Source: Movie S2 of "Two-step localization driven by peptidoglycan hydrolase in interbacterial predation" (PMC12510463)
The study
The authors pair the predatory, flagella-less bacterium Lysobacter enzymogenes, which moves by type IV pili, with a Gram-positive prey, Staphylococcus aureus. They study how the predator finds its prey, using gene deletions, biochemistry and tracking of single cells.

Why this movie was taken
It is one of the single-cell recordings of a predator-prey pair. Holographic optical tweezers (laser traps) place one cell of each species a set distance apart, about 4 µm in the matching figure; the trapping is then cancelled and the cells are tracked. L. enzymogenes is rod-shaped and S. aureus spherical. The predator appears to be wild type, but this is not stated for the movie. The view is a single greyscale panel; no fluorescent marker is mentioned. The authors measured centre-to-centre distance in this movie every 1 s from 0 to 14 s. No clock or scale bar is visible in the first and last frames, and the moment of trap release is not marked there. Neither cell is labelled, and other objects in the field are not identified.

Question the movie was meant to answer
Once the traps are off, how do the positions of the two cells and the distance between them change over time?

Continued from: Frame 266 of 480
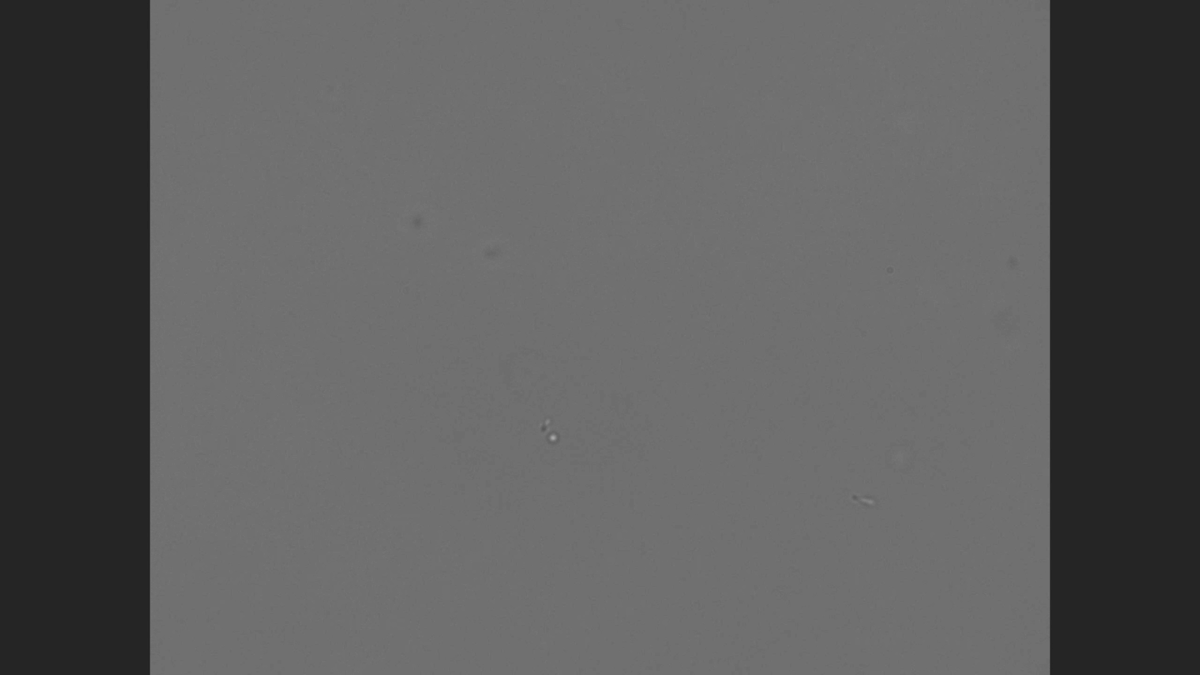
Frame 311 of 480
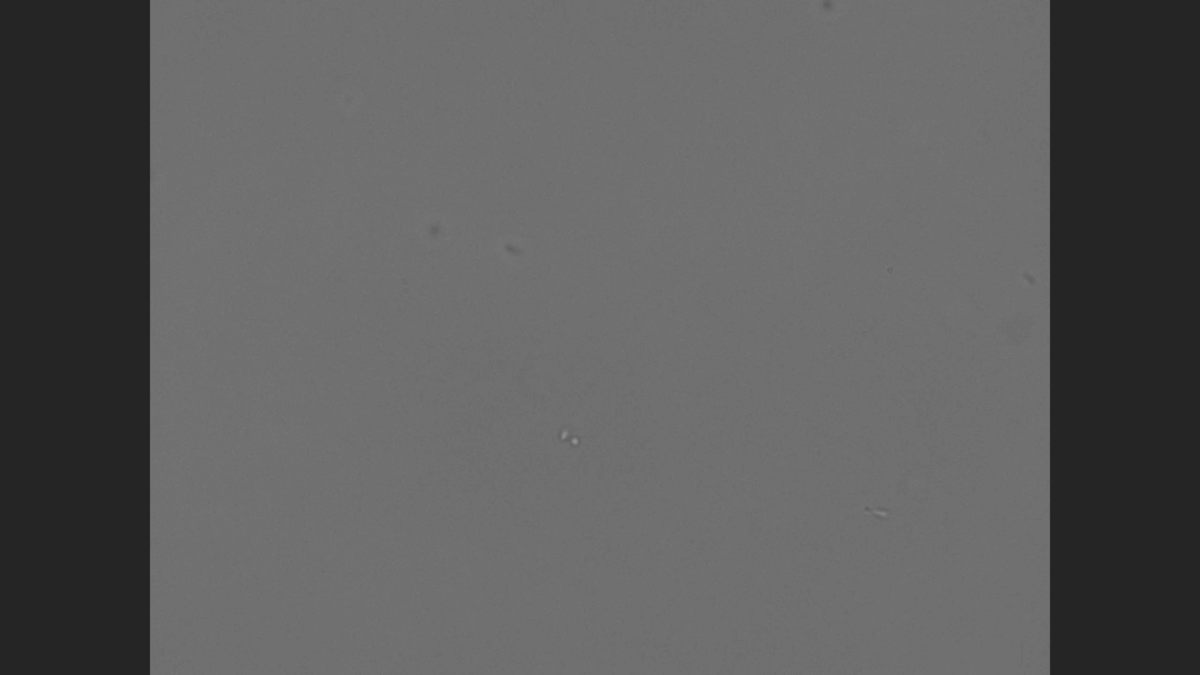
The predator and prey now stay together instead of drifting apart, which is the best hint so far of a tether. If the pair began at 4 µm, the gap opens briefly to about 2.2 µm at frame 273, is back near 1.7 µm by frames 289 to 296, and eases to roughly 1.4 µm, the closest yet. Both travel about 2.6 µm, but the flat rod and blurred cells are carried nearly as far in similar directions, so shared flow explains the joint travel.

The persistent closeness is harder to attribute to flow alone, given how fast the coccus escaped earlier. *Lysobacter* pili may be holding it on a short, slack link, though slow diffusion at close range could still produce this. Rigid attachment is unlikely: the coccus swings partly around the predator's side and fades, darkens and brightens again as its depth changes. It still lies beside the predator's flank. Both cells end bright, possibly at similar depth, but contact is not clear.

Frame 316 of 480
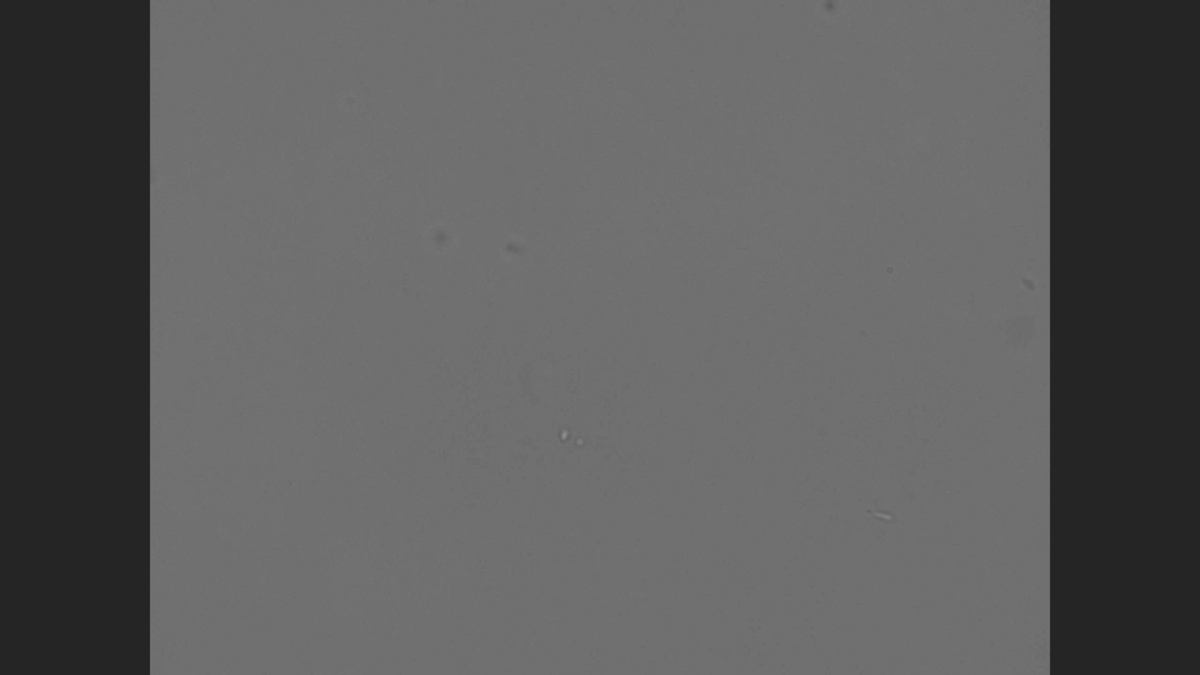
The predator has not captured its prey: the *S. aureus* coccus slips outward while *Lysobacter* stays almost still. If the pair began at 4 µm, the gap opens from about 1.4 µm to roughly 1.9 µm by frame 313 and then holds near 2 µm. Even in projection, that leaves the cell bodies visibly separate, so the previous closeness was not a firm, lasting body contact.

Diffusion can account for this small step. The blurred round cell moves about 1.3 µm over the same frames and the flat rod about half a micrometre, while the blurred rod beside the former barely shifts, so there is little uniform flow. The widening weakens the idea of a taut, retracting pilus, although a slack or extending one remains possible. The coccus nearly vanishes at frame 313 and then partly returns, so it has also changed depth, whereas the predator remains in focus, its long axis still not directed at the prey.

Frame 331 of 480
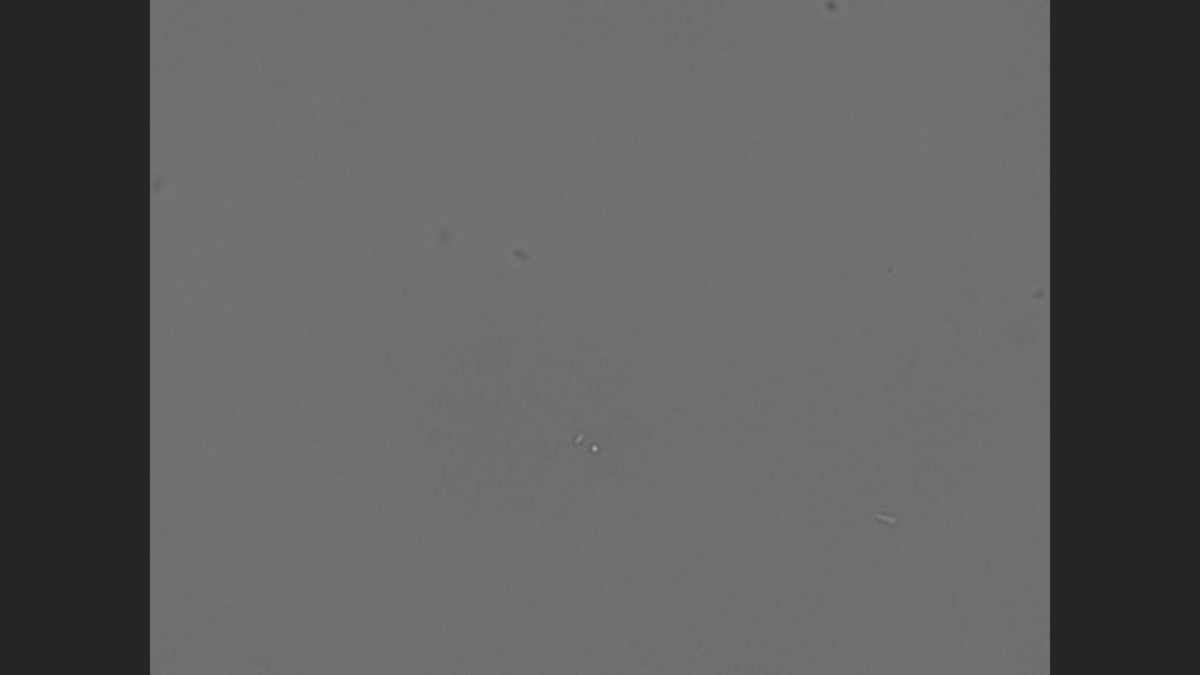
The predator and prey travel together without the predator gaining ground. If the pair began at 4 µm, both move about 1.8 µm and the gap stays near 2 µm. A pilus pulling between two cells suspended in liquid can close their gap but cannot propel the pair, so this joint travel must come mostly from flow or diffusion unless a pilus grips the glass, for which there is no evidence. The pair outruns the flat rod (about 0.6 µm) and a blurred rod (about 1.2 µm), but another blurred rod at the edge of the field moves as far as the pair, so uneven flow can explain the difference.

The steady gap is compatible with a non-retracting tether, or with neighbours sharing the same current. *Lysobacter* turns by roughly 30° and looks longer, while the coccus barely changes its bearing, which argues against rigid attachment. The predator's flank still faces the prey. The coccus brightens and stays visible, so its depth is now steadier.

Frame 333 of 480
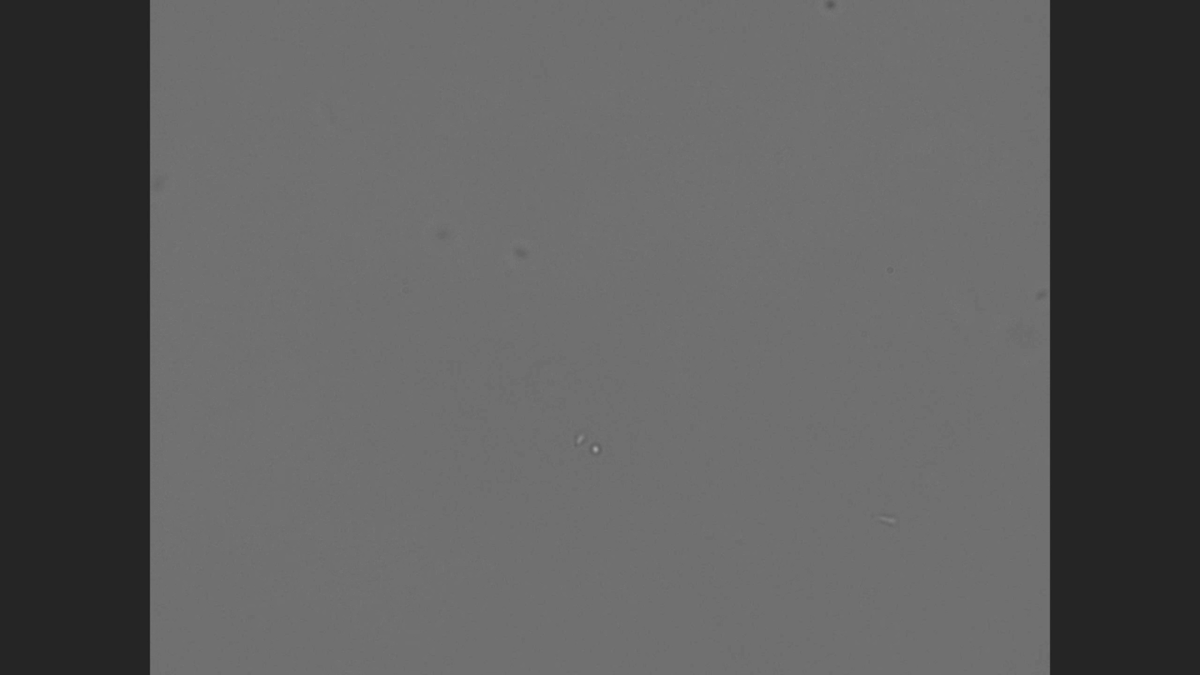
The predator and prey do not visibly change their relationship over these two frame steps. If the pair began at 4 µm, the gap stays near 2 µm, and both *Lysobacter* and the *S. aureus* coccus shift by only about 0.1 to 0.2 µm, together and in the same direction. The flat rod shifts about as little in a similar direction, while the blurred cells barely move or go differently, so weak flow plus Brownian jostling is enough to explain it.

The interval is probably under a tenth of a second, so even a pilus retracting at the micrometre-per-second rates known from other bacteria would close the gap by little more than this jitter. The stillness therefore neither supports nor rules out a tether. The predator's flank still faces the prey, and the coccus stays round and bright with a slightly stronger dark rim, probably a small change of depth.

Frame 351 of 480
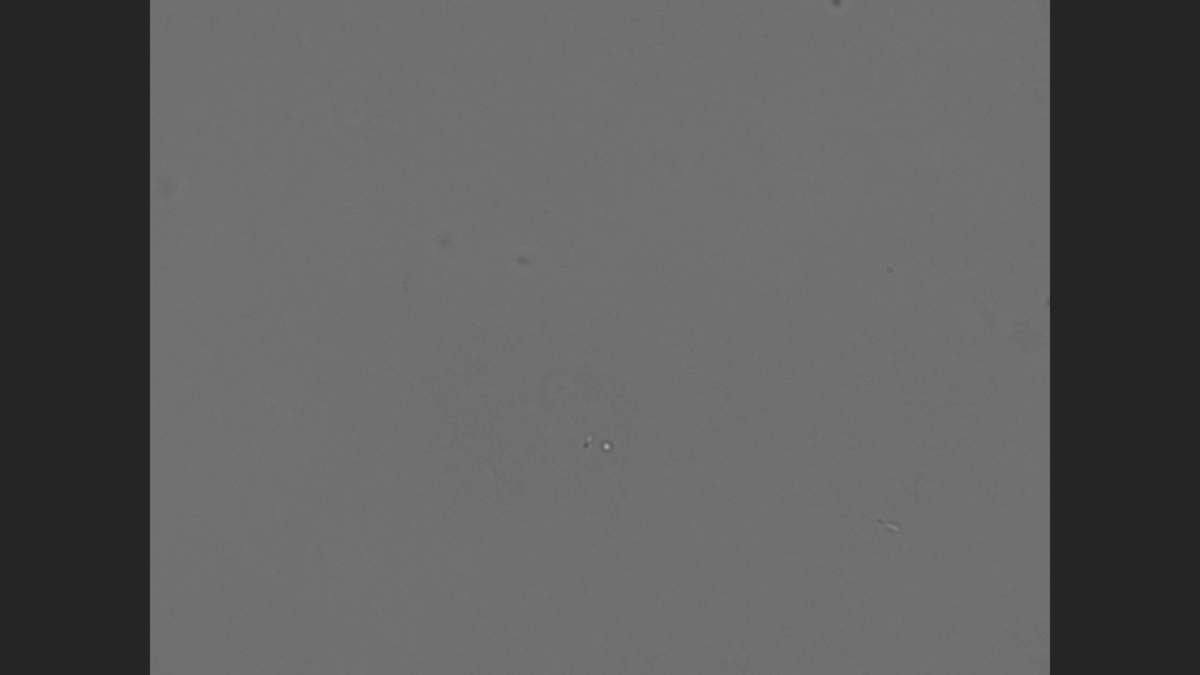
The predator and its prey remain close neighbours, but *Lysobacter* gains no ground. If the pair began at 4 µm, the gap widens from about 2.4 µm to 2.7 µm near frame 345, when the *S. aureus* coccus steps ahead, and is about 2.6 µm at frame 351. The coccus travels about 1.5 µm and the predator about 1 µm in roughly the same direction. Two blurred cells near the edges of the field drift a similar way, while the flat rod and the nearer blurred cells go sideways to it by up to about 1 µm, so uneven flow plus diffusion can still explain the joint travel. A slack tether would also keep them together, but there is no sign of a pilus shortening.

*Lysobacter* now shows one dark pole and one bright pole, probably because it is tilting with its ends at different depths. The flat rod develops the same contrast, so this fits ordinary thermal tumbling rather than a response to prey. The coccus shifts its bearing around the predator's flank, again arguing against rigid attachment.

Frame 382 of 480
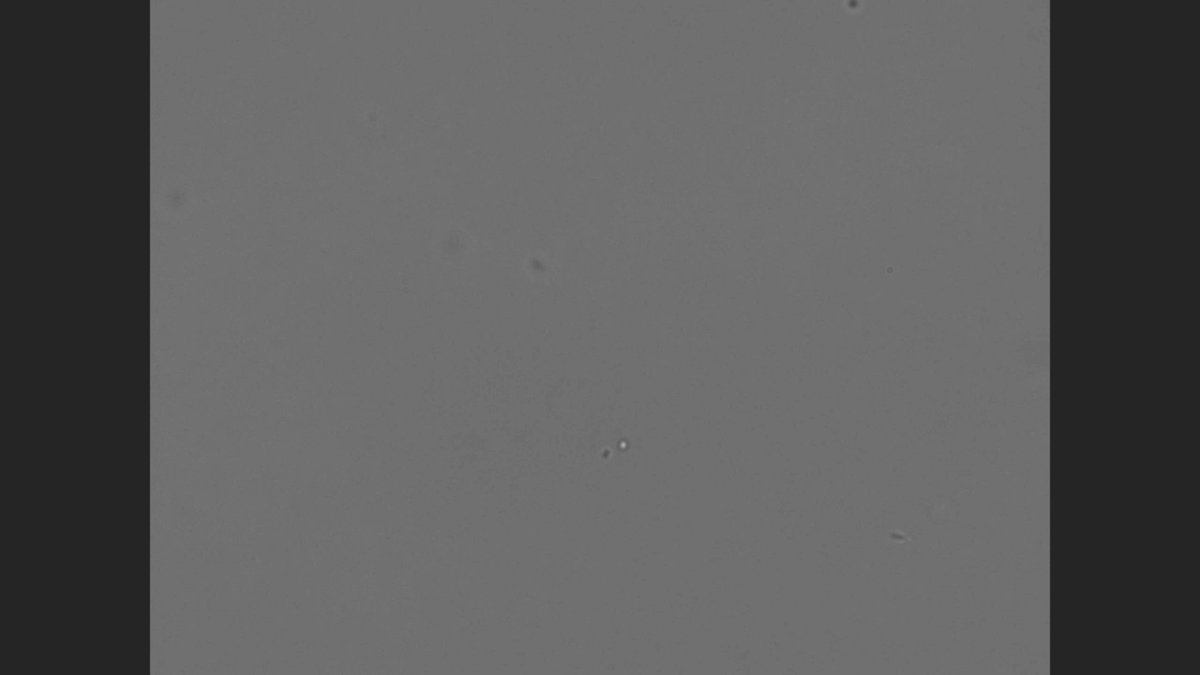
The predator and prey separate briefly and then come back together, ending with no clear net gain. If the pair began at 4 µm, the gap is about 2.3 µm at frames 356 to 361, opens to about 3.4 µm near frame 369, is still 3.2 µm at frame 377 and drops to about 2.5 µm by frame 382. Both cells contribute to this rebound. If the movie lasts about 15 s, they close at several µm per second, faster than the 1 to 2 µm per second of pilus retraction in other bacteria (PMC3691265), so a diffusive step fits better. A slack tether could still limit how far they part.

*Lysobacter* travels about 2.8 µm overall and the *S. aureus* coccus about 2.1 µm, while the flat rod and blurred cells move 1 to 1.9 µm in similar directions, so shared flow carries much of this. The predator looks shorter, probably tilting more upright. Its visible axis now lies less squarely across the line to its prey, partly because the coccus has swung around it, which is weak evidence for aiming.

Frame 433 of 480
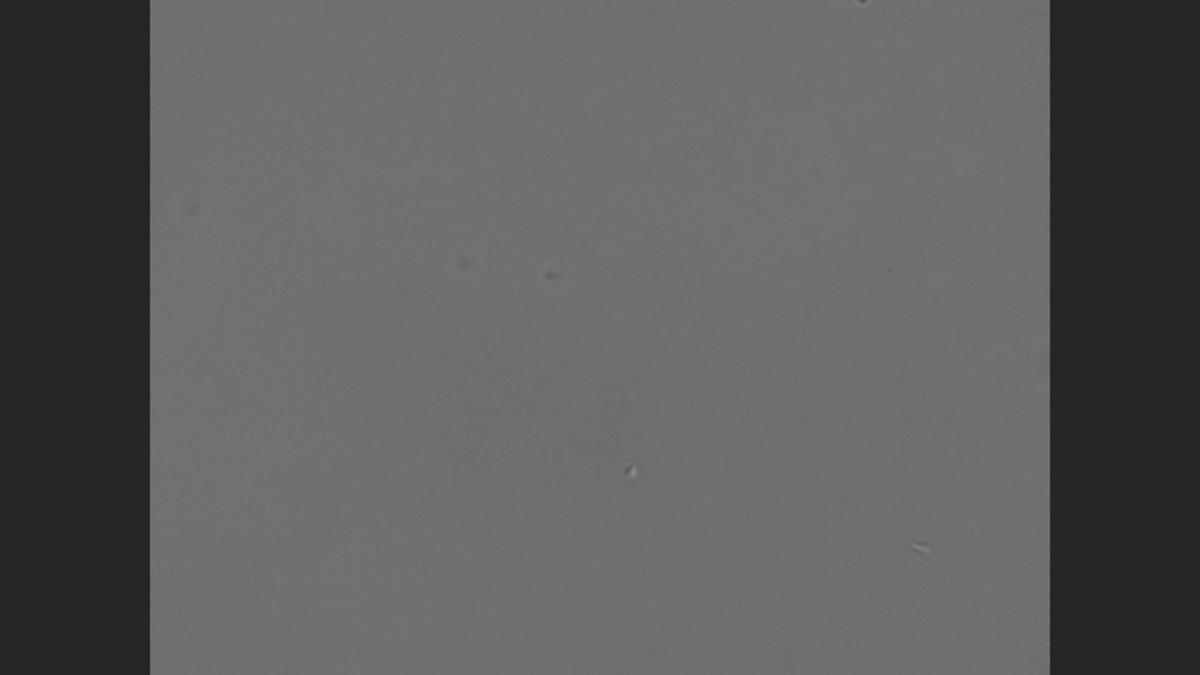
The predator may have made contact with its prey: *Lysobacter* and the *S. aureus* coccus draw together and then stay touching or overlapping in this view. If the pair began at 4 µm, the centre-to-centre gap falls from about 2.5 µm to roughly 1.5 µm by frame 391, where the rod lies flatter with one pole meeting the coccus, and this pole-first arrangement lasts until about frame 403. The rod then tumbles through a compact, end-on pose, and by frames 415 to 423 it lies flat again with the coccus against its flank, the centres about 0.9 µm apart, as close as two touching bodies of this width would be.

Both cells contribute to the closing. Most of it takes about a third of a second if the movie lasts about 15 s, around 3 µm per second, faster than the 1 to 2 µm per second of pilus retraction in other bacteria (PMC3691265), so diffusion and the rod's own turning explain it at least as well. The lasting association could be adhesion by pili or surfaces, but the move from pole to flank shows no fixed attachment point. The coccus is bright while the rod is dark, and from about frame 429 the coccus grows a broad, soft halo, so overlap at different depths is increasingly likely. The pair travels about 3.5 µm, much as the flat rod does, so flow explains its transport. The coccus shows no visible lysis.

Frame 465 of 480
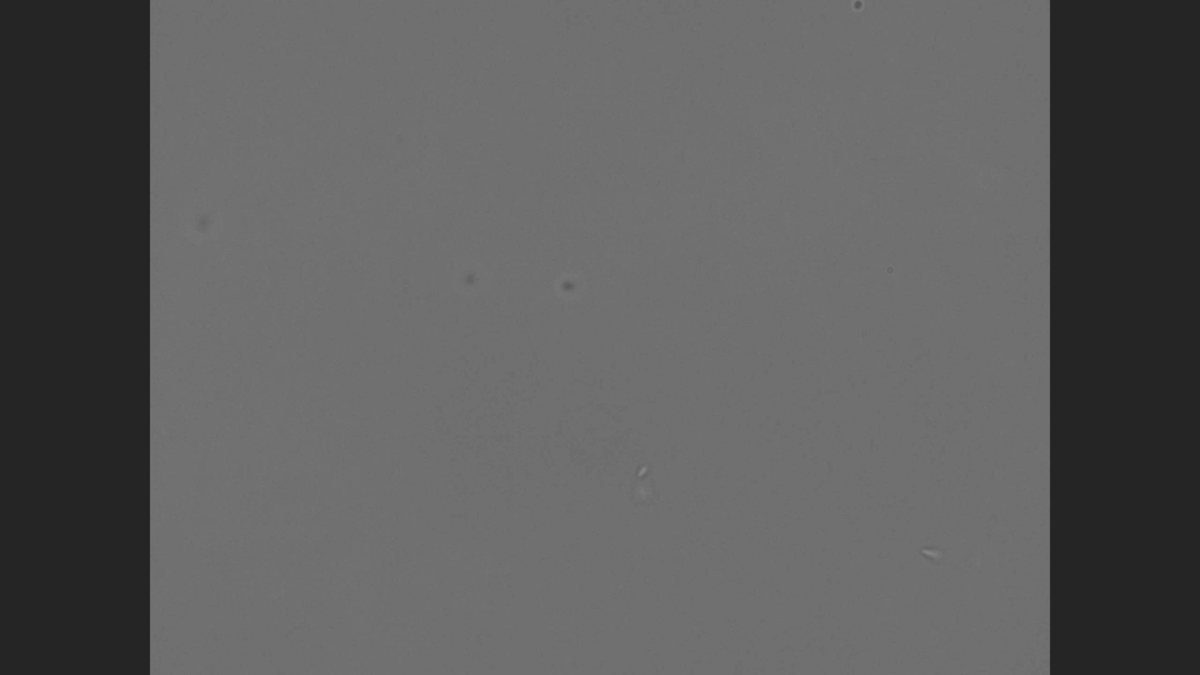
The predator does not keep hold of its prey: *Lysobacter* and the *S. aureus* coccus overlap until about frame 444, while the coccus sinks or rises out of focus, and then part from frame 445. The gap is about 1.8 µm by frame 449 and about 2.5 µm by frame 465 on the scale used so far, nearly one flat-rod length. Any contact was therefore brief or weak, or the two only overlapped at different depths.

The coccus makes the larger move, about 2.7 µm, much like several blurred cells, which travel 2.2 to 2.5 µm. *Lysobacter* moves about 1.9 µm in a more sideways direction, somewhat farther than the flat rod's 1.4 µm. Uneven flow plus diffusion can therefore part them, without active release. A slack pilus could still link them, but a taut, retracting one is unlikely.

The coccus becomes a faint, broad disc while the predator stays sharp, so they now differ clearly in depth and the true gap is probably larger. The fading therefore does not show lysis. The predator's visible axis lies oblique to its prey, without clear aiming.

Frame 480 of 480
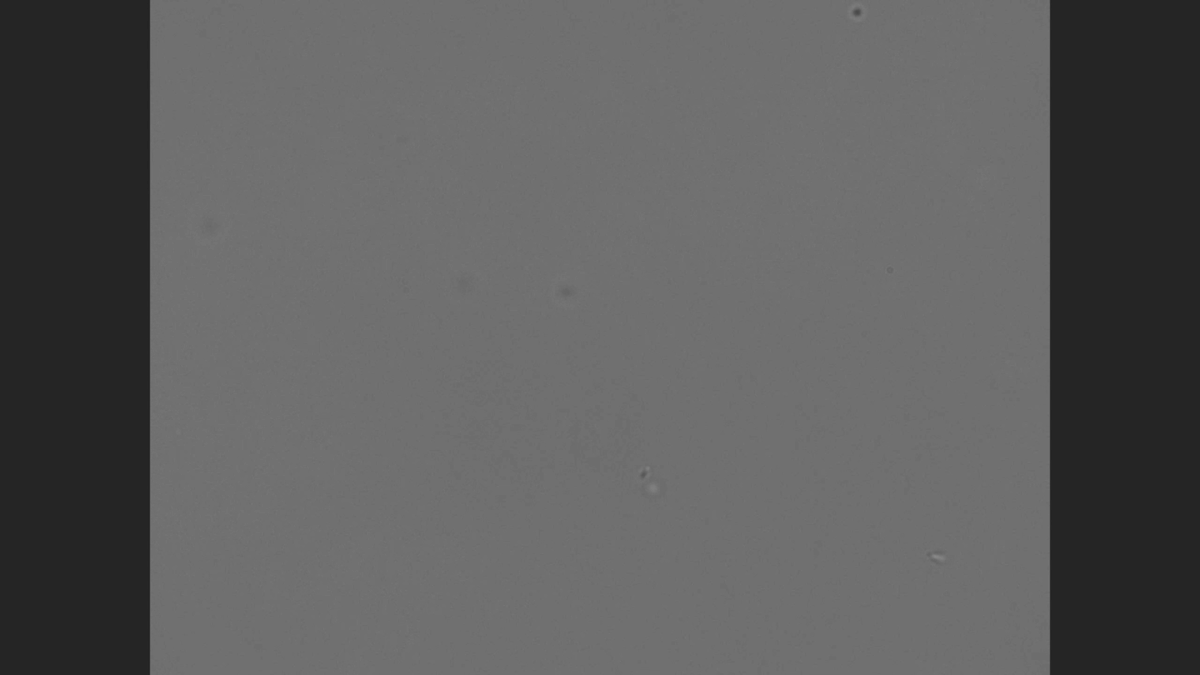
The predator ends the movie close to its prey in this view but separate from it, with only a slight narrowing at the end. If the pair began at 4 µm, the gap goes from about 2.5 µm to roughly 2.2 µm. The *S. aureus* coccus moves about 1.4 µm, mostly sideways around *Lysobacter*, which shifts only about 0.3 µm. The free cells move 0.7 to 1.1 µm in differing directions, so diffusion is enough. The coccus sharpens and brightens a little as it returns toward focus, again arguing against lysis, and the predator turns from bright to mostly dark, probably because it has tilted or changed depth. Its visible axis does not point at the prey.

Over the whole recording, the pair roughly halves its projected gap and stays within about 3.4 µm for the second half, as intermittent pilus tethering could produce. Yet the approach is irregular and both cells contribute, so this one pair cannot separate pilus pulling from flow and chance; matched recordings of pilus-deficient predators would help.

